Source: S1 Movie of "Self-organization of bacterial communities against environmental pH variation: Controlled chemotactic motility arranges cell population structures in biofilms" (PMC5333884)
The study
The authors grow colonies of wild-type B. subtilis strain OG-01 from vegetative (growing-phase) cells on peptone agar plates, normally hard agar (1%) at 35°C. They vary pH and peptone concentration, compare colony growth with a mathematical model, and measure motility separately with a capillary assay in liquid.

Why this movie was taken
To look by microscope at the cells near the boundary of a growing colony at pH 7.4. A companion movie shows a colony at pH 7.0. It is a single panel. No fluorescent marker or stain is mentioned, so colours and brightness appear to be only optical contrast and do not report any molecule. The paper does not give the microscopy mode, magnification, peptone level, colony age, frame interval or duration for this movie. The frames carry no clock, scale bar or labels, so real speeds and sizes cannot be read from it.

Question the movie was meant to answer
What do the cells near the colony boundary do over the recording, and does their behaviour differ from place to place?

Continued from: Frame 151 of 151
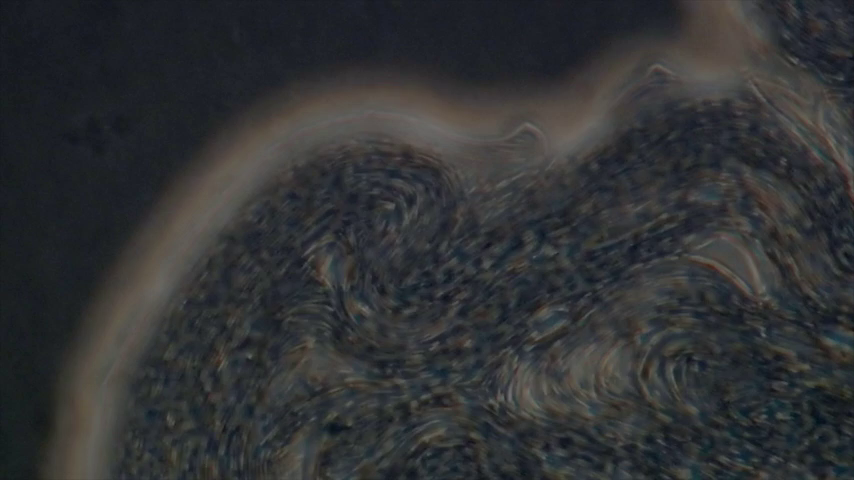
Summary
*Bacillus subtilis* cells take up peptone, grow and divide in a crowded, probably thin layer behind the colony margin. From other work, flagella can drive single rods where enough liquid is present, while growth can extend, bend and align non-swimming chains [PMC6533293]. The frames carry no clock, so times are frame numbers.

From frame 1 the colony has a lobed front with a whorl beneath one lobe, stacked arcs deeper in, and short-grained areas between. Nearly all of this pattern is still there, grain for grain, at 151. The picture shifts and changes size by about two percent either way, mostly between 83 and 125, and sharpness varies; these changes can look like cells rearranging, but whorl, grains, rim and agar marks follow them together. Cells move only in a few clearer spaces. In the gap beside the strand bundle, a strand separates from the bundle (28 to 47), swings across (57 to 86), changes angle (102 to 113), and is followed by a wavy line (138) and a hooked strand (151). Smaller changes occur in the forked patch, the patch below it and a space between the stacked arcs. The margin does not visibly advance.

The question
The movie answers much of this. Most cells near the boundary do not move, whether they are aligned in the whorl or disordered along the flank (1 to 151), and the whorl turns by less than about two degrees (31 to 151). Behaviour does differ from place to place: small pale spaces behind the edge contain moving strands or specks (24 to 151), while the equally smooth wedge does not. A packed or liquid-poor layer of non-swimming cells or chains, with a few liquid pockets, would fit. The companion movie at pH 7.0 shows the same division, so it is not peculiar to pH 7.4. No single rod can be followed for long, no real speed can be given, and slow growth could go unseen. Neither flagellar action nor an effect of pH is shown.

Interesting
1. The whorl looks like a vortex but does not turn (31 to 151). Growing chains may have buckled into it and become locked. I am confident that it is static, unsure how it formed. A long time-lapse from a few cells, with a membrane stain and a flagella-lacking (*hag*) mutant, would test whether growth alone makes it.

2. The strand in the gap moves beside an immobile crowd (28 to 151). It may be a loose chain stirred by swimming cells or by flow, or one releasing its own bending. I am confident that something moves, unsure what drives it. A flagellin stain with tracer beads, in wild type and *hag* mutant, would separate these.

3. The wedge is as smooth as the mobile gap, yet nothing moves in it (1 to 151). It could be empty, dry or filled with matrix. I am confident it is quiet, unsure what it is. Membrane and matrix stains with focal stacks and a fluid tracer could identify it.

